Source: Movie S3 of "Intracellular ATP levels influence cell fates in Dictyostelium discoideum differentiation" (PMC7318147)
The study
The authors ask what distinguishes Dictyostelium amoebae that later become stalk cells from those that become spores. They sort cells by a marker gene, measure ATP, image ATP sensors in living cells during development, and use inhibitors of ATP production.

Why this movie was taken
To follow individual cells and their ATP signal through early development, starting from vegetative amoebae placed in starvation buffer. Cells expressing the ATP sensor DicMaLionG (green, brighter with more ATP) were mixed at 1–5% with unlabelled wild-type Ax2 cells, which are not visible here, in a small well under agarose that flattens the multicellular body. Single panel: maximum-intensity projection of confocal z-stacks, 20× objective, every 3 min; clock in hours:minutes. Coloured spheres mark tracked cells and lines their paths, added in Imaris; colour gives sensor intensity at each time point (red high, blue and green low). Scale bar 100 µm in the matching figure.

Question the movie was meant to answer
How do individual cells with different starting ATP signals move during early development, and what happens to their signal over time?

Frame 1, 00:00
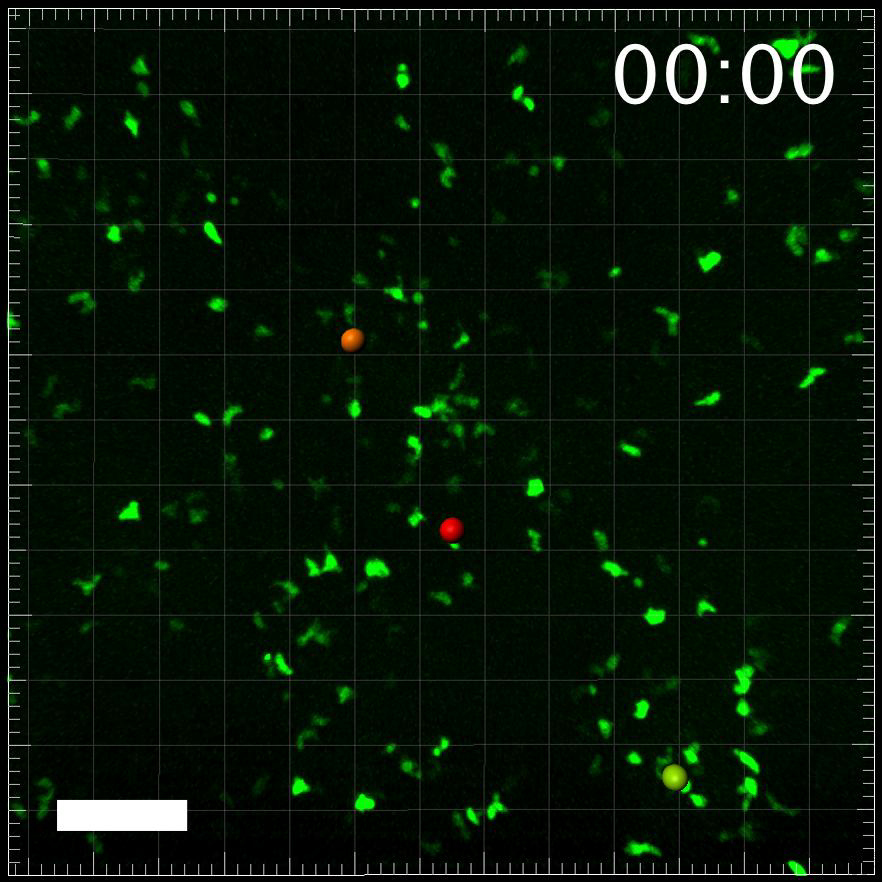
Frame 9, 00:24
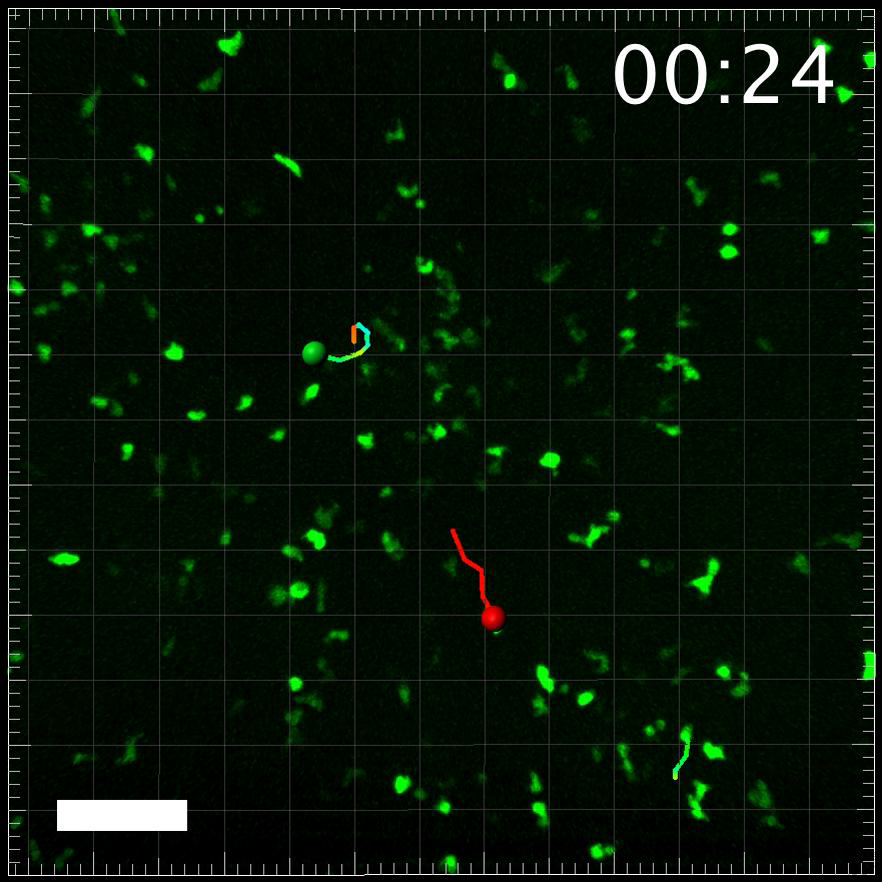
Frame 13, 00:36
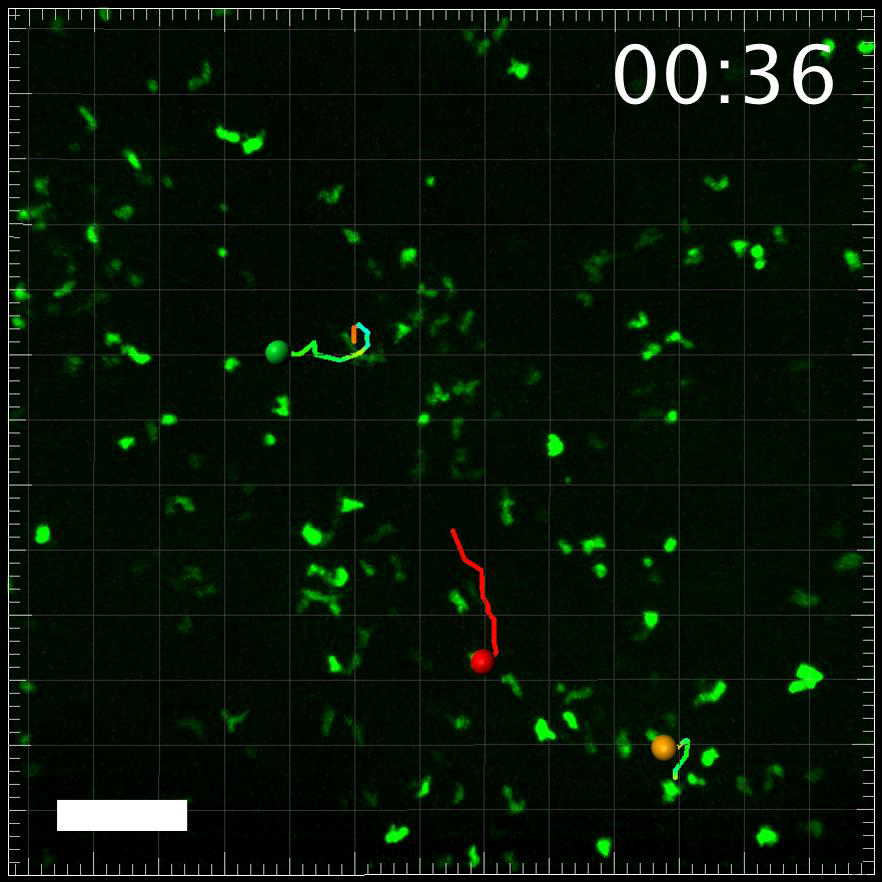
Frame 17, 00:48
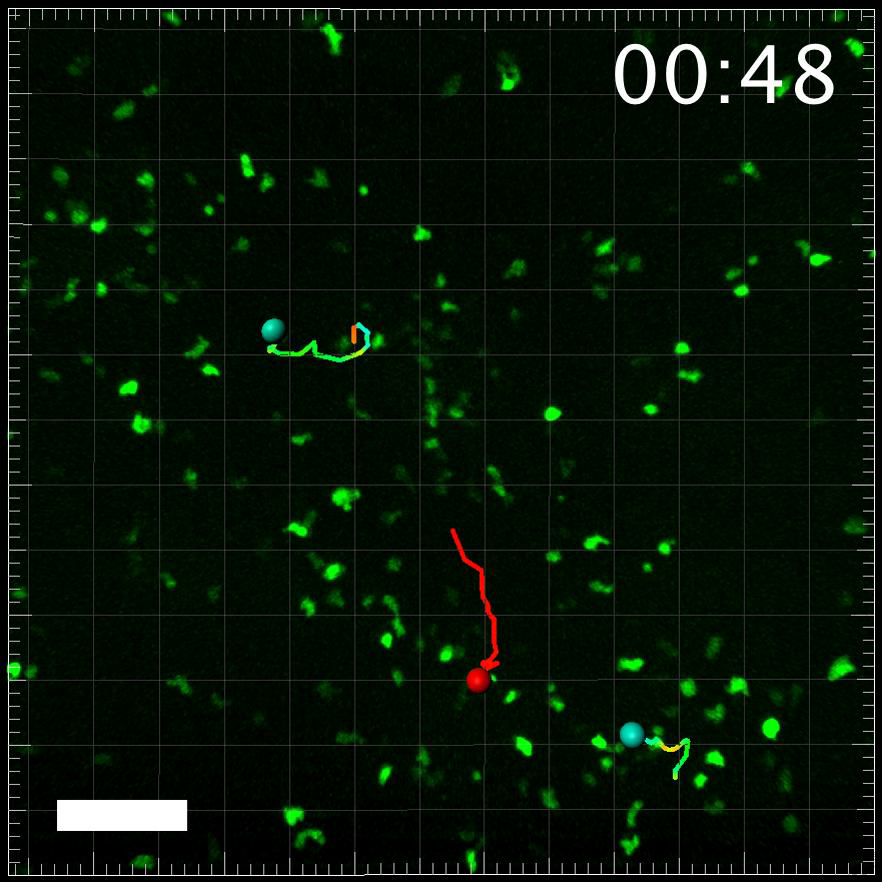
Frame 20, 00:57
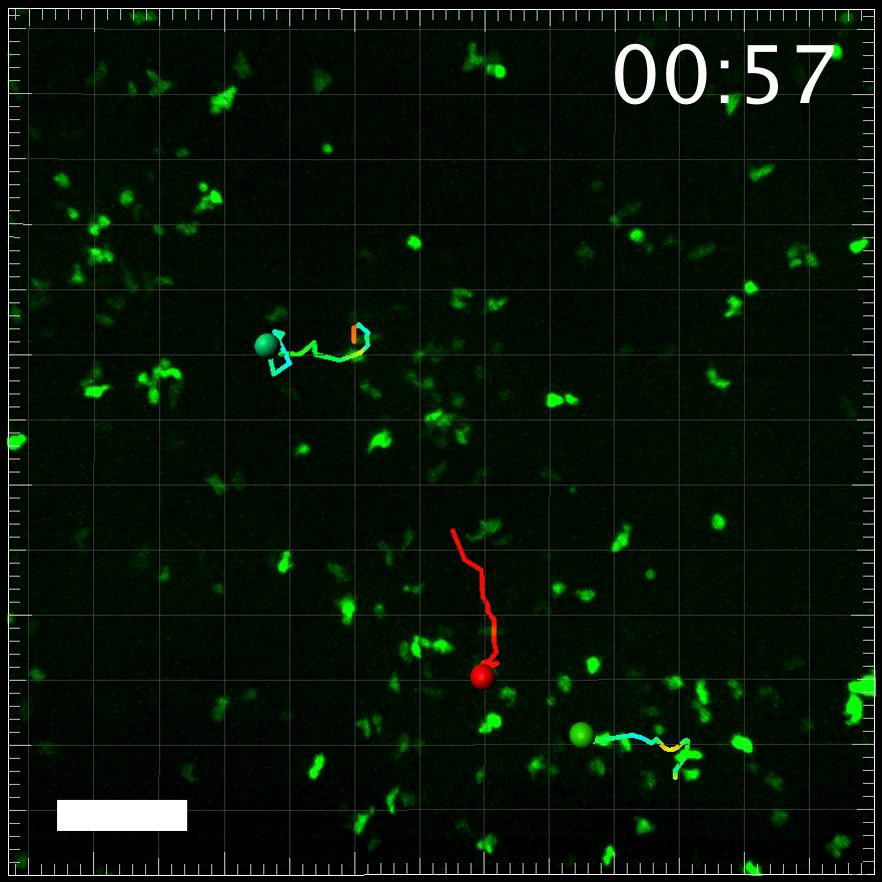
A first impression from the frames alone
Dim and bright labelled cells may occupy different territories before aggregation, and the tracked cells end near patches matching their own signal. Seen: labelled cells in the middle of the field look predominantly small and dim from the first half hour onward. The central patch later forms there. The territory near the third cell's starting point holds many bright cells and becomes the bright patch. The persistently high cell ends at the bright patch, and the two lower-signal cells end beside the dim central one. Established: cells that differ in nutrition or cell cycle at starvation can differ in fate and sorting in Dictyostelium. Inference: ATP-like state could already be regional before mounds form, or cells of similar state could share a response threshold and join the same centre. Simple vignetting normally darkens edges rather than the middle, but depth, agarose height or a local expression bias could give the same pattern. Three tracks cannot show sorting.

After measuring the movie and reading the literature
One amoeba gathering site draws brighter cells early
In this one field, amoebae that enter the lower-right gathering site in the first three hours carry a brighter ATP-sensor signal than those entering the central site, but such patchiness is within what chance places in the same field show early on, and its cause and any sorting by ATP are untested.

Limits first. This is one field, seen as a clipped projection with a single-colour sensor. Whether brightness here means ATP, sensor amount or depth cannot be tested, and no other movie shows several mounds forming.

Part of the first reader's impression holds. Amoebae near the future lower-right mound are brighter from the first half hour (+0.31 log units, 34 track fragments, p=0.024). The cells entering it in the first three hours are bright in 20 of 32 cases, against 2 of 22 at the central site and 8 of 36 at the far one. After that, entering cells no longer differ. Late in the movie that mound is brighter than 97-100% of random places in the field.

Other parts do not hold so well. The centre looks dim mainly because it is crowded: twice the background number of labelled cells at frame 1, the surplus being faint, with bright cells as common as elsewhere. Its own cells are not significantly dimmer in frames 1-10, although a mild dimming could be missed and the ring around it is dimmer. Early on, the bright site is only at the 92nd-93rd percentile of random places, and a scan that allows for choosing the location afterwards is negative in 7 of 7 sampled frames before frame 30. With three sites, such patchiness could be chance.

Do cells choose a mound by their signal? Not shown. Cells entering and leaving each site match in brightness in 6 of 6 comparisons, and different surroundings are enough to explain the early difference. The tracked cells end roughly where the reader said, but cell 3 began inside the later bright patch and left it, and cell 1 began orange before turning blue.

A local optical shadow is unlikely: cells crossing a patch border do not change brightness (centre -0.07, n=42; bright +0.03, n=47), and a planted shadow would have been detected. A shallow gradient or depth effect remains possible; faint central cells are slightly blurrier and the central body is less sharply outlined in the published bright-field images.

The paper shows the same field in Fig. 3a and reports mixing within mounds; I found no comparison between mounds. The nearest study opened concerns ATP-rich cells moving within mounds.

My inference is that a patchy mixture of bright and faint cells is gathered locally. A metabolic territory remains possible, at about one in ten. Several wells, a ratiometric sensor and z positions would decide.

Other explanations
1. Regional ATP-like state before mounds (about 10%). For: bright-patch fragments +0.31 log in frames 1-10, dim ring around the centre, early entering cells. Against: early size within random-disc scatter, scan 0 of 7 before frame 30, one field, intensity-only sensor.

2. Like cells choose the same centre (about 3%). For: early entering cells differ between sites. Against: this needs only different surroundings; inbound matches outbound in 6 of 6; entering cells do not differ after frame 60; cell 3 left the bright patch. The decisive test, cells starting between two sites, was not run.

3. Depth or uneven illumination as the main cause (about 12%). For: faint central cells about 5% blurrier early; central body less sharply outlined in Fig. 3a; far patch dims as it compacts. Against: cells crossing borders do not change: centre -0.07 log, SEM 0.05, n=42; far -0.03, n=53; bright +0.03, SEM 0.07, n=47; a synthetic -0.2 shadow gives t=-5.1. An earlier hand-drawn bright zone gave +0.17, SEM 0.08, n=24, not reproduced. A shallow gradient across the field is not excluded.

4. Regional differences in sensor amount (about 10%). For: no reference fluorophore in this movie. Against: Fig. S3B shows no evident correlation of sensor with act15p-mRFPmars (n=214), although omt12p-mCherry correlates strongly (R2=0.85).

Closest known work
Nearest: PMC9623536 (opened, passages): ATP-rich cells are slower in aggregation and mound phases and tend toward the mound centre. Same: ATP sensor and movement. Differs: behaviour inside a mound, not differences between neighbouring mounds.
PMC7318147 (opened; source): same movie, within-mound mixing only.
PMC6408547 (opened): in simulation, signalling centres arise in denser areas. Same: central site already crowded at frame 1 (23 against 12). Differs: no ATP, simulated, below a monolayer.
PMC11832675 (opened, passages): metabolic-enzyme heterogeneity biases fate; no territories in the passages read.
PMC2586364 (abstract only): genetically different isolates partly exclude one another during aggregation; cause is genetic.
Left as new: one site whose early entering cells are brighter than its neighbours', in one field.

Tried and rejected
- My first reading, that the claim was a crowding illusion, was narrowed after the track-fragment, ring and entering-cell tests went partly against it.
- Hand-drawn zones were replaced by discs on late positions and random discs. Bright against centre in frames 1, 5, 10: p 0.056, 0.027, 0.060, borderline.
- The 6-neighbour autocorrelation can count one split cell twice; its 0-20 px ring includes self-pairs. The 22-110 px version is cleaner but weaker.
- The dimmest scanned disc is never below p=0.05, though it lies in or near the centre in several frames (5, 7, 15, 60, 140).
- Removing the bright patch leaves some autocorrelation at frames 80 and 120 (p 0.038, 0.034).
- Nearest-neighbour links (<18 px) favour slow cells; fragments are not independent.

